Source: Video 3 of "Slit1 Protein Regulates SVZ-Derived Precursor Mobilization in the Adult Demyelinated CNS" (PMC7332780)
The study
The authors ask whether Slit1, a secreted guidance protein, has a role in the movement of neural precursor cells (NPCs) from the mouse subventricular zone, in the brain after demyelination and in culture. They compare Slit1-/- with Slit1+/- (control) mice.

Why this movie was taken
It belongs to the culture migration assay. Cells from the cerebral hemispheres of newborn (P1) mice were selected magnetically for PSA-NCAM, an NPC surface marker, and plated on poly-ornithine/laminin as neurospheres or dissociated cells. The frames show scattered cells, so this is probably the dissociated preparation. The file has no descriptive caption or label: whether these cells are Slit1+/- or Slit1-/- is unknown. Single panel, grey transmitted light, no fluorescent marker shown. The methods give 12 h of filming, one frame every 15 min; the file has about 73 distinct frames, so its exact interval and duration are uncertain. No scale bar or clock.

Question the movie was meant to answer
How do individual NPCs of this genotype move on the substrate, in speed and in direction over time?

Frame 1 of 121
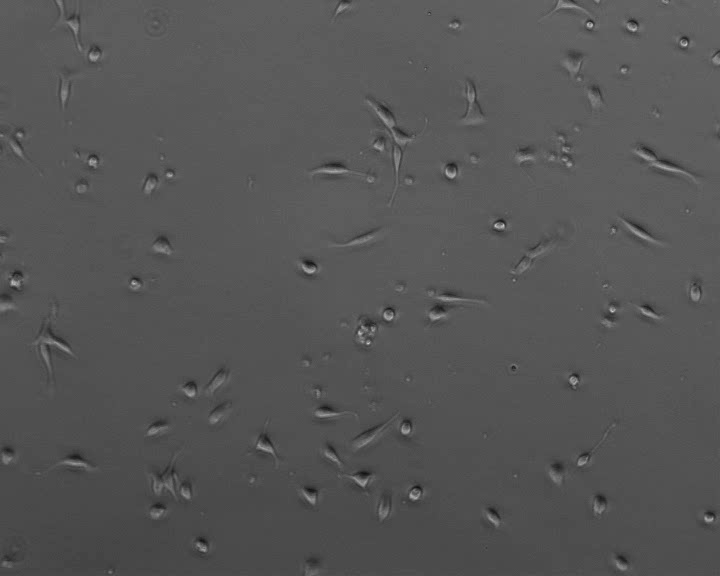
These are neural precursors taken from newborn mouse hemispheres by their PSA-NCAM, a bulky polysialylated surface molecule that loosens cell-cell adhesion, and they now sit on laminin, which precursors generally grip through integrins. Most have already attached and polarised: many are spindles with one or two tapering processes, and a few spread a broad, fan-like edge that is probably a lamella. One small cell body carries a single long, thin process with a swollen tip, resembling a migrating neuroblast or young neuron, so the population looks mixed, though shape alone cannot assign fate.

In other studies, such cells extend a leading process by actin assembly, then pull the nucleus and cell body after it using microtubule motors and myosin. Secreted Slits act through Robo receptors to restrain or redirect protrusion, and neuroblasts can make Slit1 themselves. With no evident imposed gradient, the assay tests how fast cells move and how well they hold a course, but this genotype is unknown.

Cells are mostly scattered, with a few pairs and small groups whose contacts could influence steering. Compact, round cells may be poorly attached, dividing or dying; one granular, blebbed cluster is probably dying. One frame shows polarity, not yet movement.

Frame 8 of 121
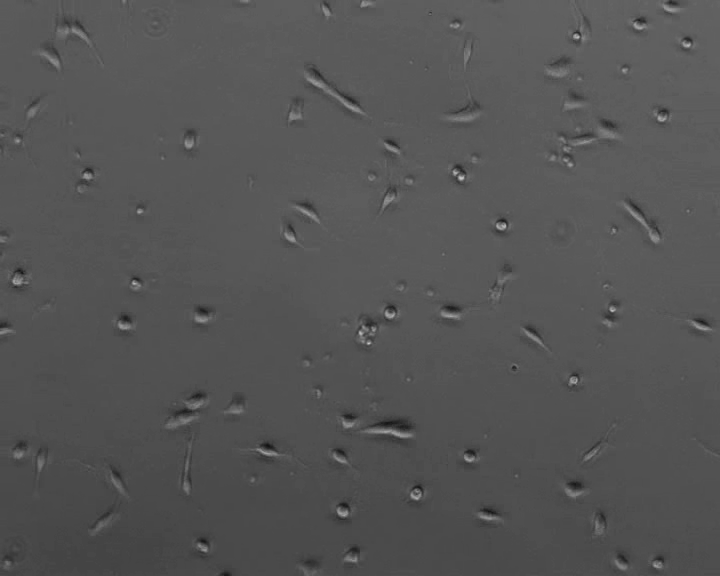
The attached precursors are moving actively while repeatedly changing course and partners. The crossed group near the centre breaks up, leaving two cells end to end and others apart, and a trio at the left edge also scatters. New contacts form elsewhere, so adhesion is transient, as expected for PSA-NCAM-bearing cells, although PSA's role is untested here.

Movement and polarity are partly uncoupled. One compact cell advances several body lengths in uneven steps along a fairly steady course, whereas a three-process cell swings its axis round and becomes bipolar with little net displacement. Another hardly moves once it has drawn out a long process. The neuroblast-like cell keeps its process tip in place while its body edges toward it, consistent with the pulling step described earlier.

The granular cluster stays put, supporting death. One round cell now appears as two touching spheres, probably a division, though blebbing remains possible. Large steps between frames make some identities uncertain, and without a known genotype none of this can be credited to Slit1.

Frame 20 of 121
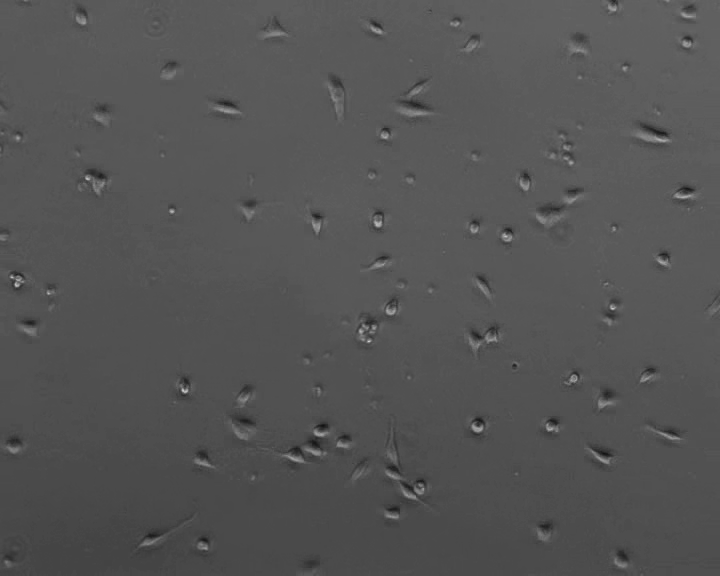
The precursors are dividing as well as migrating. Below the granular cluster, a long, flattened cell withdraws its processes, rounds up, splits into two touching spheres and is replaced by attached, spreading cells, probably its daughters. This is the expected mitotic sequence, in which cortical actomyosin rounds the cell and most substrate adhesions loosen before they re-form on laminin. A second round cell above the cluster also becomes a doublet. The doublet noted earlier has given way to elongated cells, favouring division over blebbing, so some round cells are only pausing to divide.

The lower-left precursors line up into a loose stream, shift toward the centre over long trailing processes, then bunch into compact bodies. Neuroblasts in vivo migrate in chains using each other as substrate; here the alignment is brief, and shared guidance is only a guess. The crossed pair at the top separates, so contacts remain reversible. The granular cluster remains fixed, and its round neighbour barely moves.

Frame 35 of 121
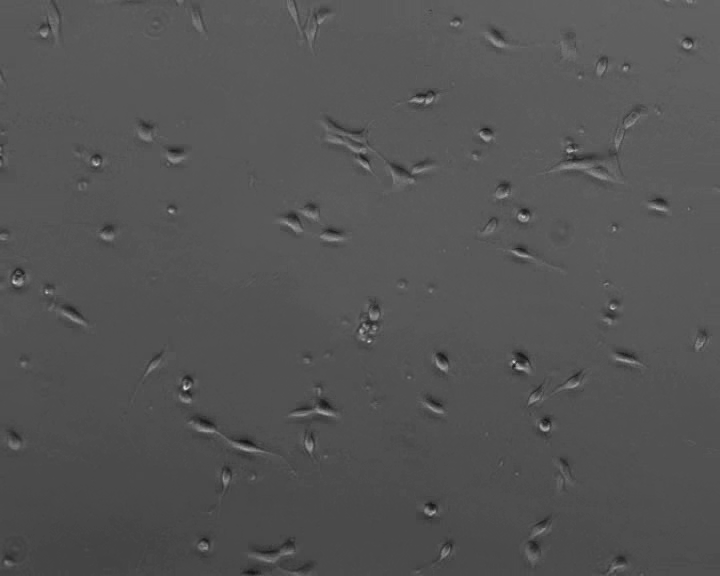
The precursors repeatedly build and dismantle chain-like contacts, still with no common heading. The lower-left bodies stretch out again into an end-to-end chain running toward the centre, which breaks into separate spindles; later, cells there are joined by a long process. On the right, another group persists longer, gathering around stationary debris as a branched network whose shape and probably membership change. A third assembles late, above the centre. Chance collision followed by brief adhesion would explain these groups; attraction is possible but not separable here.

A precursor also picks up a load. Well to the right of the cluster, a round, particle-bearing body has sat fixed since the start, probably a dead or poorly attached cell. A neighbour comes to touch it, the two blend into an elongated pair, and the body is then gone from its place while a granule-laden cell sits nearby. Whether the load is engulfed or only stuck to the surface cannot be seen.

The round neighbour I called nearly immobile skirts the granular cluster, alternating between spindle and sphere, then probably settles on it. Another round cell, right of the lower-centre group, splits into two touching spheres, looks single again, flattens, and is replaced by two aligned spindles. Division is likely, though an arriving cell could be one of the two.

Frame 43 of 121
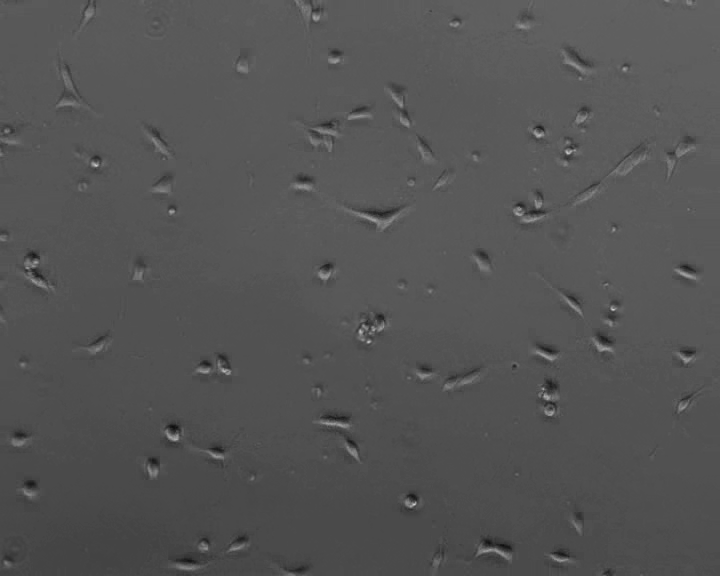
The precursors keep dividing while their chains dissolve, so the culture stays dispersed. The compact cell to the right of the granular cluster rounds up, pinches into two lobes and gives way to attached cells. An adjacent spindle mingles with them, so which are the daughters is uncertain, but the sequence strongly suggests mitosis.

The right-hand network contracts and then scatters, leaving its debris behind. Some cells there later form a long chain away from it, which weakens any idea that debris holds them. The lower-left chain and the group above the centre also come apart. Near the centre a spindle becomes three-cornered, probably by growing competing protrusions before choosing a new direction.

The cell on the granular cluster shifts from its top to its side, so it is still motile, with no visible clearance of the cluster. Further right, the granule-laden cell crawls downward with its whole load and comes to rest against a round neighbour. It is therefore a moving carrier, although the frames do not show whether the granules lie inside it or on its surface.

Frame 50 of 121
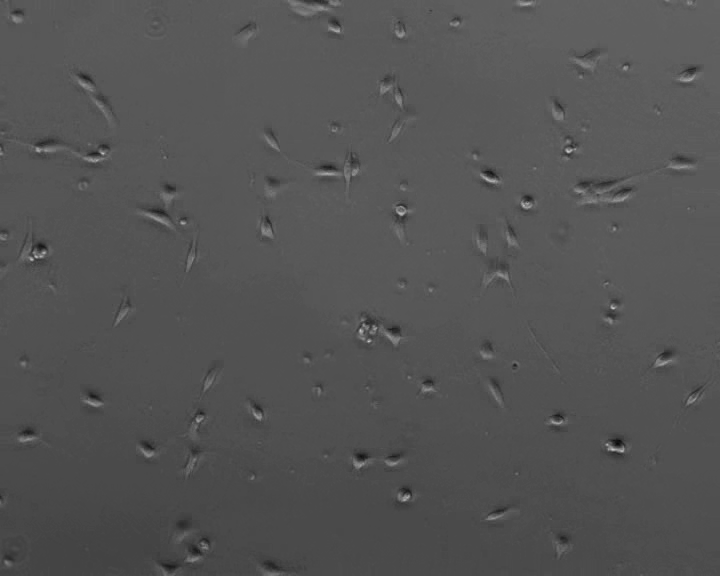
The precursors keep moving by pulling the cell body along a process, and one now shows what happens to the rear. The spindle with a long process, right of the granular cluster, reverses its course: its body travels up toward neighbouring cells while a thin tail stays anchored behind it. At the end the tail still lies straight on the substrate, but the body has apparently joined a three-cornered cell. Rear adhesions probably held until the tail thinned or tore, though a faint connection may remain.

The right-hand chain shortens into a side-by-side bundle, still tethered to a further cell, so contacts are rearranged as well as lost.

The cell on the granular cluster spreads away from it, leaving the cluster unchanged, which weakens the idea of clearance there. The granule-laden cell and its round neighbour press together, stretch out as one elongated profile and then part, and the load leaves with one of them. It is attached firmly enough to survive that contact, which favours a living carrier over early death. A round cell above the cluster looks double only where a fixed particle lies against it, so no division is shown there.

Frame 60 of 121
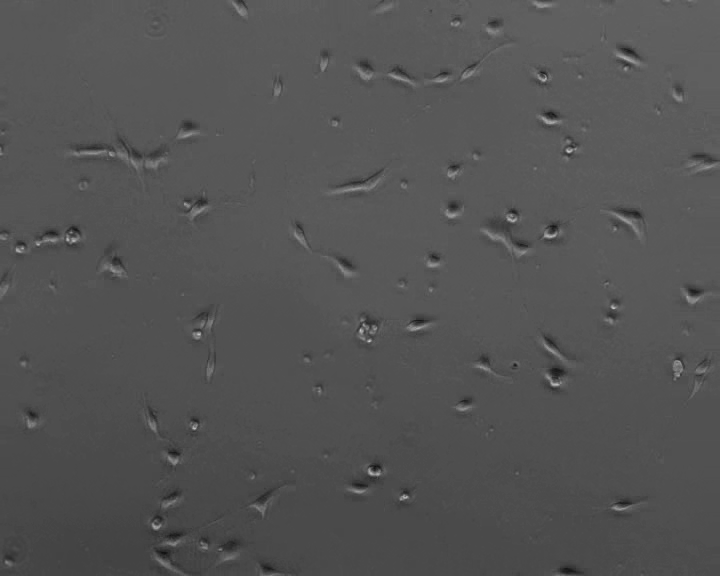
A precursor now travels along another's trail, the clearest tandem migration so far. Left of centre, several cells briefly line up end to end. One breaks away toward the granular cluster drawing out a long rear process, and a second cell meets that process, elongates along it, and the two move on in tandem. In vivo, chain-migrating neuroblasts use one another as substrate; contact guidance or adhesion probably explains this, without needing a diffusible attractant.

A spindle also descends where the abandoned tail lay, so that tail was either still connected or served as a track, weakening my tearing interpretation. Elsewhere the right-hand bundle stretches into a long chain and disperses while a four-cell row assembles near the top.

The cell on the granular cluster leaves it uncleared, yet another precursor reaches a previously fixed particle, which then shifts with it, suggesting pickup or attachment. The granule-laden cell keeps travelling but ends compact and granular, reopening the possibility of death.

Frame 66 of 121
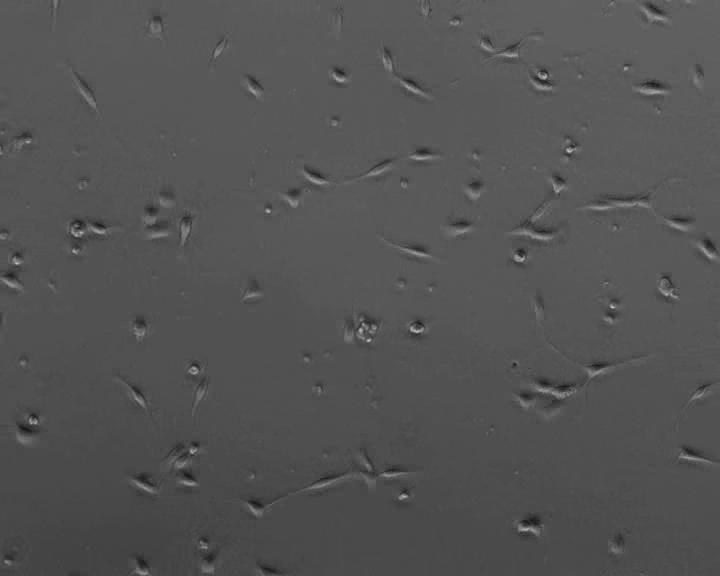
Trail-following recurs, now on the right. The descending spindle keeps a long process attached to the group above while becoming three-cornered. One cell in that group then stretches along the process, detaches and travels down it. The process is therefore more likely a contact track than a passive remnant, although shared substrate cues remain possible. Tandem movement is brief, however: the earlier left-of-centre pair separates, its leader probably reaching the granular cluster while its follower turns back upward.

Proliferation probably continues. Right of the granular cluster, a spindle rounds up and becomes two touching spheres along its former axis, then looks single again, so mitosis is likely but its outcome is unresolved. Just below the descending spindle, a compact body opens into two flattened cells that bundle with arriving neighbours. Two cells had come together at that spot just before, so this was more likely an overlap than a division. Near the bottom, a round cell flattens into the end of a new chain, while the upper row scatters.

The compact granular cell on the right moves steadily upward, making passive death less likely.

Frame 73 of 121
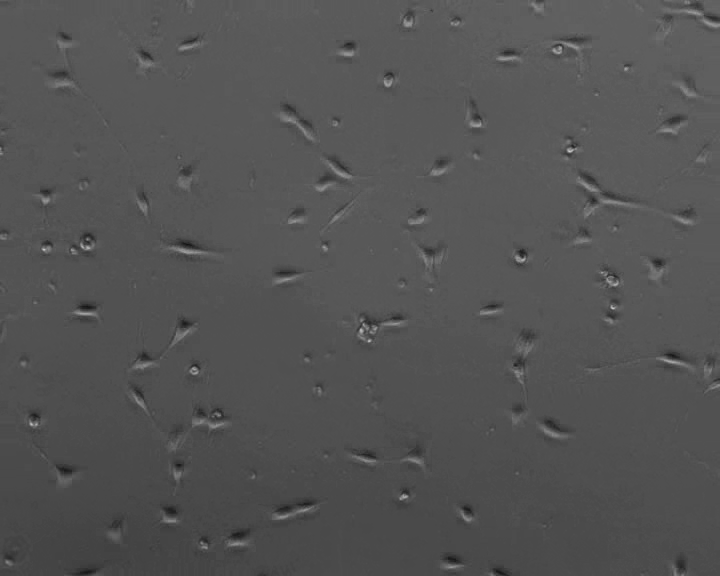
The mitosis left open at the last note now resolves. The rounded precursor right of the granular cluster re-attaches, gives way to two spindles in line, and these part, one reaching the cluster while the other moves away. Presumed sisters thus take opposite headings along one line, so shared origin does not impose a shared course. Near the bottom, a compact pair separates into two motile cells. It was an end-to-end pair of spindles just before it contracted, so these are probably neighbours rather than daughters.

The three-cornered cell on the right resolves its polarity: one direction wins, and the body advances steadily away from the bundle, drawing out a long rear process. No cell follows clearly, so a trail does not guarantee tandem migration. The bundle behind it re-forms as a loose column, while the bottom chain breaks into pairs.

Particles shift with cells near the top and lower left, strengthening the case for pickup or adhesion, though not for engulfment. The granule-laden cell veers sideways and stops just short of a pair of fixed debris particles, its body hard to make out among the granules. It has stopped, died or drawn itself in; one frame cannot say which.

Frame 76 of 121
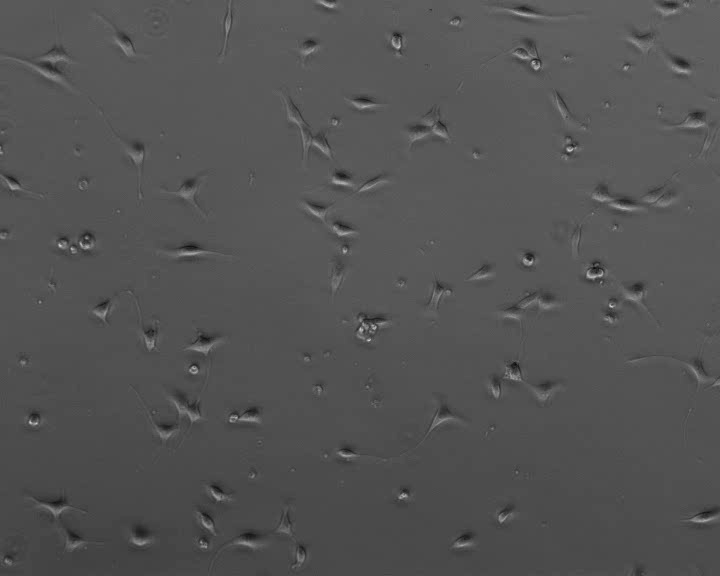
The precursors' contacts now act as extensible tethers, shortening in one group and lengthening in another. In the right-hand bundle the long bridge shortens and its far cell comes back, packing the cells into a row; below the central cluster, a linked pair separates while a thin, curved process still joins them. Actomyosin tension could pull cells together when adhesion holds, and local protrusion could pay the process out, but force is not measured.

Rear release keeps pace with advance in the solitary cell at right: its tail tip creeps after the body, which turns multipolar beside neighbours. By contrast, a lower-left cell moves off with its tail tip still anchored. Sharper focus makes some thin processes look new.

The lower-left precursor drags its particle at its edge, favouring surface attachment over engulfment. The granule-laden cell moves away from the fixed debris, which stays put, and now shows a clear body with its granules on it, so it is a living carrier that had only paused.

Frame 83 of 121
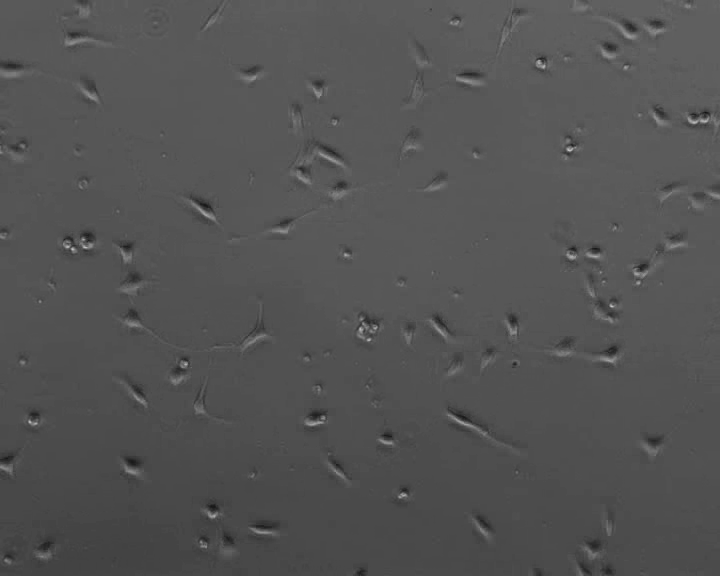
The precursors again pair division with turnover of contacts. At the right edge, an attached cell rounds up and becomes a touching doublet in the same place, strongly suggesting mitosis, though the daughters have not yet spread.

The curved tether below the central cluster no longer joins its pair, and one partner becomes a long, bipolar spindle. A new link forms left of the cluster: a compact cell advances over a long trailing process that meets a neighbour's, then becomes three-cornered as it sends out a new arm. Whether the processes adhere or merely cross is unclear. A row that assembles to the right of the cluster soon loosens, leaving the cluster uncleared.

The granule-laden cell travels right with its load and reaches a neighbour through a thin process, again behaving as a living carrier. The lower-left cell still carries its particle, but near the top a particle remains after its neighbours leave. Such attachments therefore seem reversible, which fits surface adhesion better than engulfment there.

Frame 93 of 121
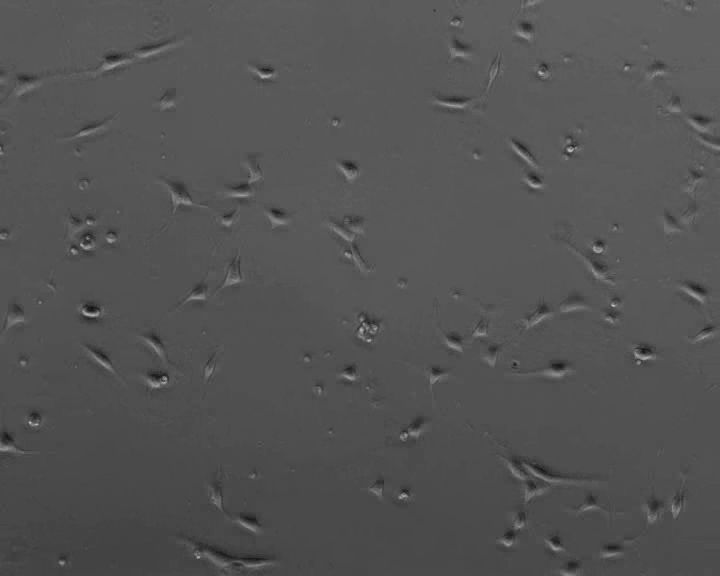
The precursors form chains that differ in lifetime, so contact strength probably varies. At the upper left, cells line up end to end and stay joined through most of the interval, while the row right of the granular cluster extends, then splits into spindles and pairs, and the bundle above the centre scatters.

The link left of the cluster parts early. The three-cornered partner moves up and away while the other's process briefly remains, favouring crossing or weak adhesion. The long spindle below the cluster first shortens, then advances over a lengthening rear process and meets a group. Its leading process reaches a cell beyond, which moves off without visibly pulling the spindle along.

The right-edge doublet gives way to attached cells, supporting division. Left of centre, a spindle rounds up, briefly looks double and re-attaches; an arriving neighbour obscures the daughters. Another cell further left has just rounded up, perhaps for mitosis. The granule-laden cell still travels with its load.

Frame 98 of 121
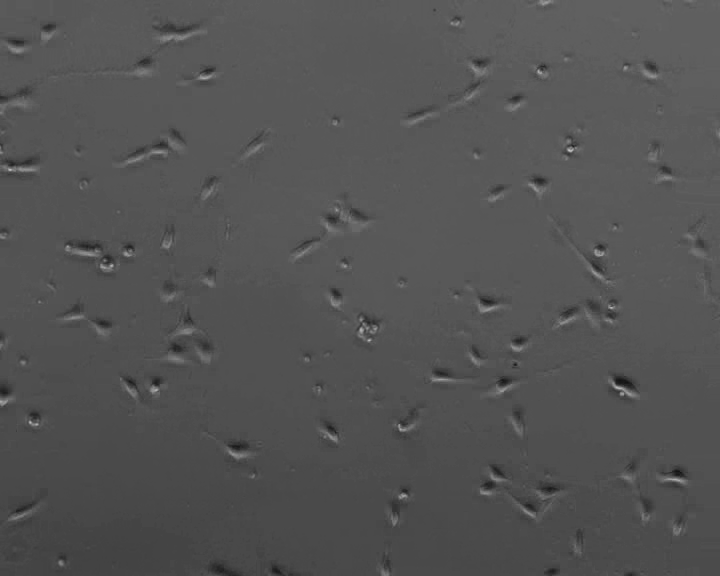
The precursors translocate their bodies along existing processes, and one shows how far this separates body from periphery. To the right of the granular cluster, the cell with a single long process moves its body in that direction while a thin process appears at the opposite end. This one reaches past where the body started, so it cannot be a rear simply left behind; it either grew out actively or was too faint to see before.

The upper-left chain advances, then loosens between its front cells while the rear process stays stretched, so even this longer contact yields. In the lower-right bundle, cells open into a branched network and part; one climbs away, drawing out a thin tail.

The rounded cell further left gives way to two attached cells that separate, strongly supporting mitosis. Above it, loose particles shift as a cell elongates among them, probably through adhesion. The granule-laden cell elongates and turns back with its load, still favouring a living carrier.

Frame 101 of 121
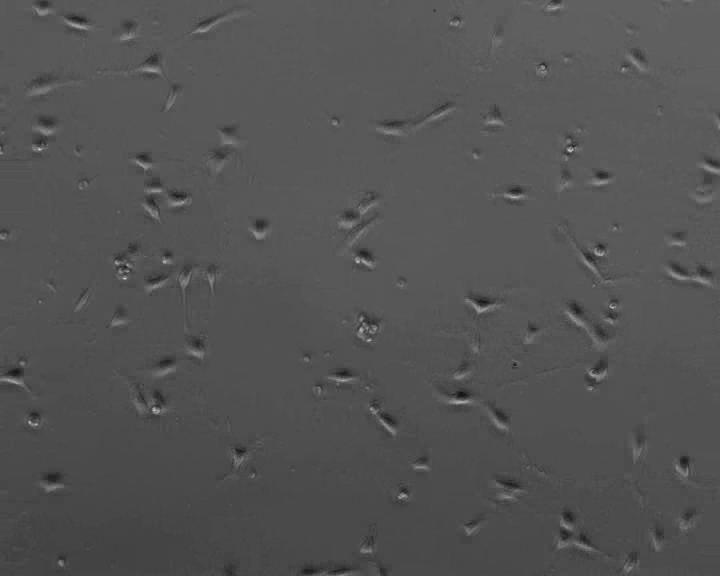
The precursors exert traction on their surroundings as well as on their own bodies. At left, the cell stretched between loose particles shortens against the larger bright one, and the particles end up packed into one clump with the cell body at its edge. Adhesion plus actomyosin contraction would explain this; uptake is not shown. It also means the central granular cluster, which I took for a dying cell, could partly be debris gathered by cells.

Just below, the three-cornered cell commits to its upward arm: it elongates, and its body moves up the arm, leaving a long, thin tail toward its former neighbours. The cell beside it extends a similar process that then shortens without clear net travel, so protrusion alone does not ensure migration.

The upper-left tail shortens from its far end while its body barely advances, consistent with rear release. The lower-right network bundles, then splits again. The granule-laden cell continues back with its load.

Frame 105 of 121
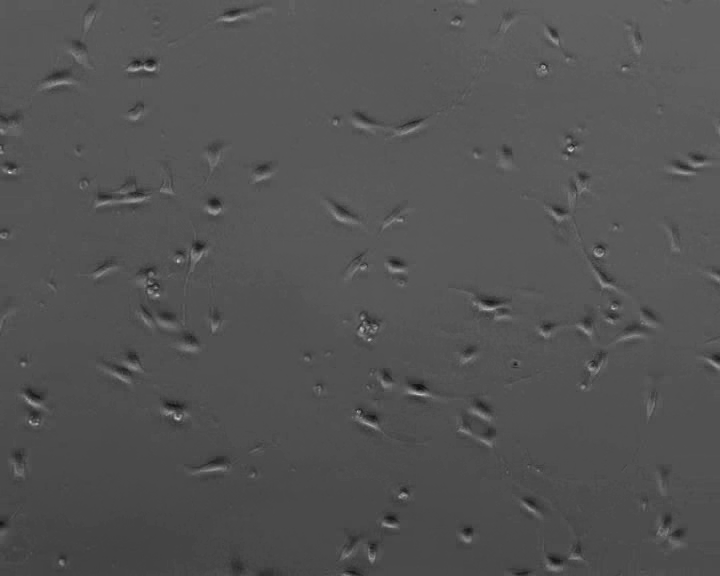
The precursors again pair division with traction on their surroundings. At the upper left, the cell with the long process withdraws it, rounds up and becomes two touching spheres in place, strongly suggesting mitosis. That makes the tail shortening I read as rear release more likely preparation for division, which dismantles adhesions and processes.

At left, two neighbours with parallel processes take opposite directions. One edges upward behind a fine new leading process while its long tail stays on the substrate. The other's body travels down to the lower end of its process, leaving a thin tail above. I said this cell's protrusion brought no net travel; the move was only delayed. Different headings side by side argue against one shared directional cue there.

The packed debris shifts toward these cells with a cell body at its edge, so it is being dragged, with uptake still unproven; the central cluster stays fixed. On the right, cells link into a long, branching chain.

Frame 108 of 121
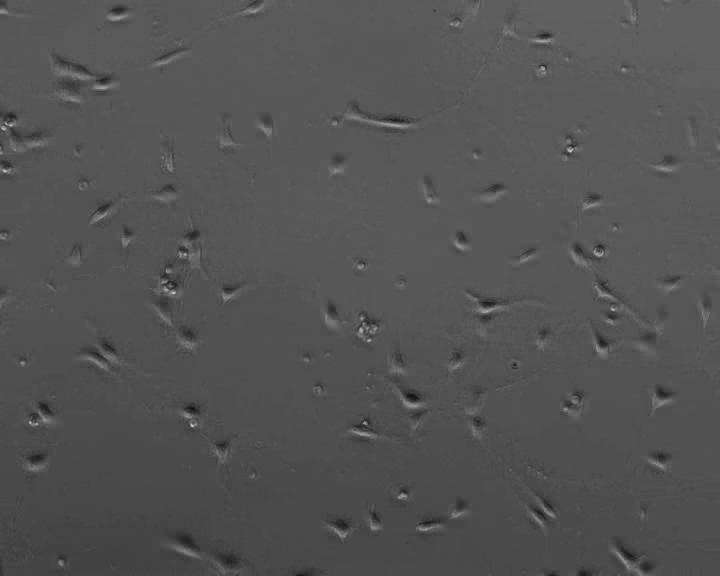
The precursors reverse course and dismantle contacts within a few frames, so a chosen heading is short-lived. The upper-left doublet gives way to flattened cells in a row with a neighbour, and one, probably a daughter, then moves off; this strongly supports mitosis, with adhesion and polarity regained quickly. Below it, a compact side-by-side bundle stretches into a diagonal chain, then scatters.

Of the two neighbours with parallel processes, the lower one apparently turns back upward, loses its long tail and becomes three-cornered, so its descent was no lasting commitment. A round cell moves onto the other, which then spreads while its long tail fades from view, probably retracted; contact may have reset its polarity, but timing alone cannot show that.

The packed debris shifts again toward this pair, but no cell body clearly holds it at the end. In the centre, a cell departs and leaves its particle behind, favouring reversible surface attachment. The granule-laden cell keeps its load as it travels.

